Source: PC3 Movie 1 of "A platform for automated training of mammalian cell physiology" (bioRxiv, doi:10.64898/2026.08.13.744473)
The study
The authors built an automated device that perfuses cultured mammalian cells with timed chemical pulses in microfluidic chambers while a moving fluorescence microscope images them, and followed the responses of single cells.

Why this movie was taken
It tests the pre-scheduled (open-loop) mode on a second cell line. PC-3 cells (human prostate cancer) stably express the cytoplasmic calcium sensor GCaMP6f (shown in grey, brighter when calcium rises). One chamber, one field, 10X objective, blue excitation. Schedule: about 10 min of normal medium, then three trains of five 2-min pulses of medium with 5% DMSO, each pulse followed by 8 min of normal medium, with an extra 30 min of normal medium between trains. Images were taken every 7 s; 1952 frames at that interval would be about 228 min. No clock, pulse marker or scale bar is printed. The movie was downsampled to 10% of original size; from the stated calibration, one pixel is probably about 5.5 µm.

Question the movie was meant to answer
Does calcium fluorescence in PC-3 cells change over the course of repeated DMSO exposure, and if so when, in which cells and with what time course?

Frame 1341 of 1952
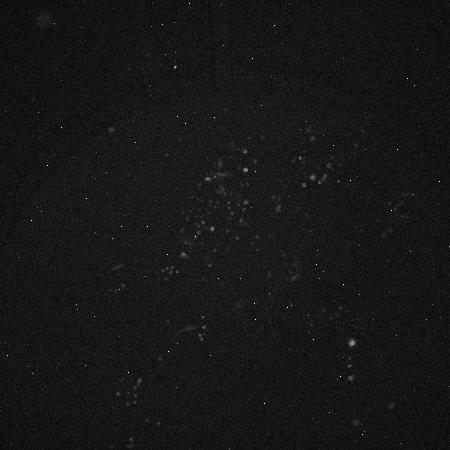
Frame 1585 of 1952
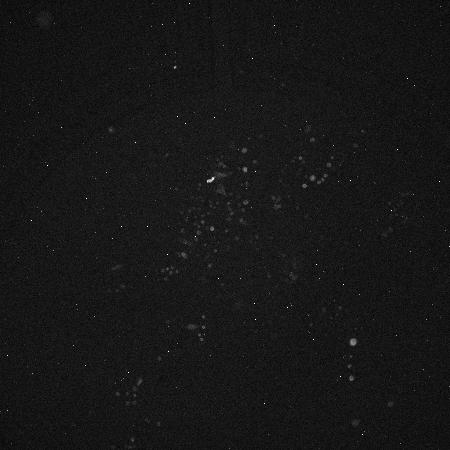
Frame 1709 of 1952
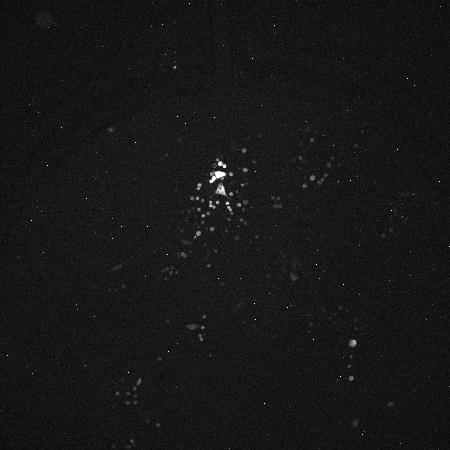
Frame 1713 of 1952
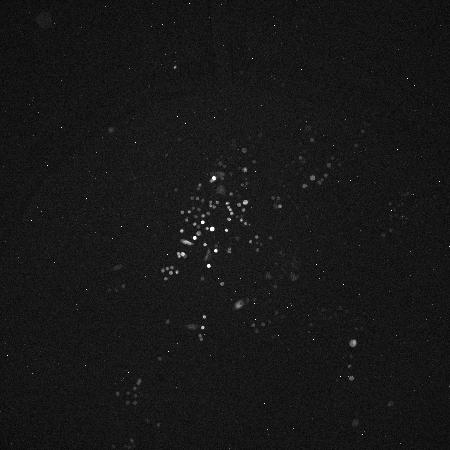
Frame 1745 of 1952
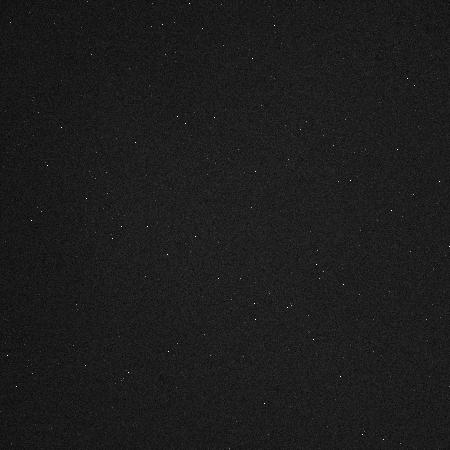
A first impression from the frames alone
Long course of one probable source cell: jump, stretching, stepwise brightening, wave, then loss of signal. Seen: this cell shifts about 30 µm during the fifth response of train two, becomes a short bar, brightens abruptly at 1529-1533 as another response fades, steps up again near 1601 and 1621, sits at the apparent wave origin at 1709, then fades smoothly to below its earlier level. On the nominal clock this takes about an hour. Inference: osmotic or mechanical injury may have become calcium overload, then membrane leakage with ATP release. Each step near a pulse suggests accumulated damage in one cell while the population mean shows none.

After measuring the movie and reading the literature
A calcium-overloaded cell loses signal as wave starts
In one chamber, one of 288 bright spots followed stayed abnormally full of calcium for about 20 minutes and lost its signal as a calcium wave spread from its position, which suggests, but does not prove, that it burst.

What cannot be tested comes first. No dye, ATP sensor or blocker was used, and sampling of about 27 s cannot put rupture before the wave. The history concerns one cell of 288 spots and one wave in one chamber.

The observation holds. One object is continuous in the kymograph. It moved about 30 µm in about 80 s at the fifth response of train two, crept toward an elongated neighbour and lengthened from about 5 to 9 pixels. Drift does not explain this, but ordinary migration with tail release could. At 1529-1533 its light doubled at constant area; a second real step came at 1621, while the step near 1601 is mostly the shared pulse response. At 1709 a wave appeared whose best-fit origin is 8 pixels away, with two touching neighbours also possible. The cell then decayed over about 36 s while lit neighbours recovered sooner, and only a faint streak remains. Beyond 25 px, cells below responded far more often than cells above (32 of 45 against 1 of 18), which would fit carriage by flow, though flow direction is unknown.

The simplest reading is injury with calcium overload, then leakage of cell contents. Several measurements limit it. The other burst in this movie, at 1629, has no such precursor among 48 nearby spots. Another cell rounded up, doubled in brightness and stayed bright to the end without bursting. The source did not rise further just before the wave. In one of three C2C12 movies a cell flashed once after a DMSO response, a nearby cell lit, and its signal vanished, with no overload beforehand. That relative supports flash-and-loss after pulses, and weakens overload as a requirement. The abrupt changes cluster after response peaks, but the window was chosen afterwards and the third-largest rise falls outside it.

The paper's Figure 8C shows the wave as a separate spike just after the ordinary third response, and its legend already suggests damage or rupture. It does not describe a source cell or a wave in the passages read. Injury waves in PC3 cells and lysis of single cells under osmotic shock are published, and corneal work warns against assuming ATP. What is new is one cell's record before the event. Its use is a caution: a tall population 'response' in a training experiment may come from one failing cell.

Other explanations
(a) A touching neighbour is the source and the bar only receives the signal: about 20%. For: inside the origin uncertainty. Against: both neighbours return to about baseline, only the bar is abnormal before and gone after.
(b) The bar dies or detaches because of the wave: about 15%. For: order unresolved, no pre-wave rise. Against: elevation preceded it by about 20 min.
(c) For the jump and stretch only: ordinary migration with tail release, about 60%. For: trailing spot, continued slow approach, elongation minutes before brightening. Against: jump falls on a DMSO response.
(d) Contact or engulfment as the trigger of step 1: about 15%. For: bar reaches the neighbour's spot then. Against: overlap with a dim spot cannot double the light.
(e) Debris: under 3% (continuous, DMSO-responsive object).
(f) Drift, focus, exposure, splicing: under 2%; blank or dim frames excluded, and the tall peak is also in Figure 8C.

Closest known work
Nearest: PMC2857883 (opened in passages): scraping PC3 and A549 monolayers starts calcium waves attributed to extracellular ATP. Same: PC3, injury-type wave. Differs: imposed scrape, no source-cell history, no DMSO.
PMC8307140 (opened in passages): hypotonic shock lyses single fragile A549 cells with ATP bursts. Same: sporadic single-cell bursting under osmotic change. Differs: ATP luminescence, serum starvation, no prior calcium course.
PMC11023258 (opened in passages): corneal epithelial waves after laser membrane tears, not reduced by apyrase in the epithelium, so ATP must not be assumed.
Abstract only: PMC3404987, DMSO raises membrane permeability to calcium and Yo-Pro-1; PMC10190626, calcium in entosis.
Left as new: one cell's hour-long record before an unprovoked-looking wave in a DMSO pulse experiment.

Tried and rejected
Stage drift for the jump; condensation for step 1; the 1601 step as cell-specific; debris. A source cell for the 1629 burst: none among 48 nearby spots. Jump rarity: not established, the matcher confuses close cells. Washout timing: jump, steps at 1533 and 1621, and wave fall in a window covering 19% of the cycle, naive chance 0.001 for four or 0.007 for the last three, but window and events were chosen afterwards; the third-largest rise (+660 at 1553) lies 28 frames after a peak, outside it, and smaller rises are scattered. General link of overload to bursting: contradicted by cell (353,342) and by the 1629 burst.

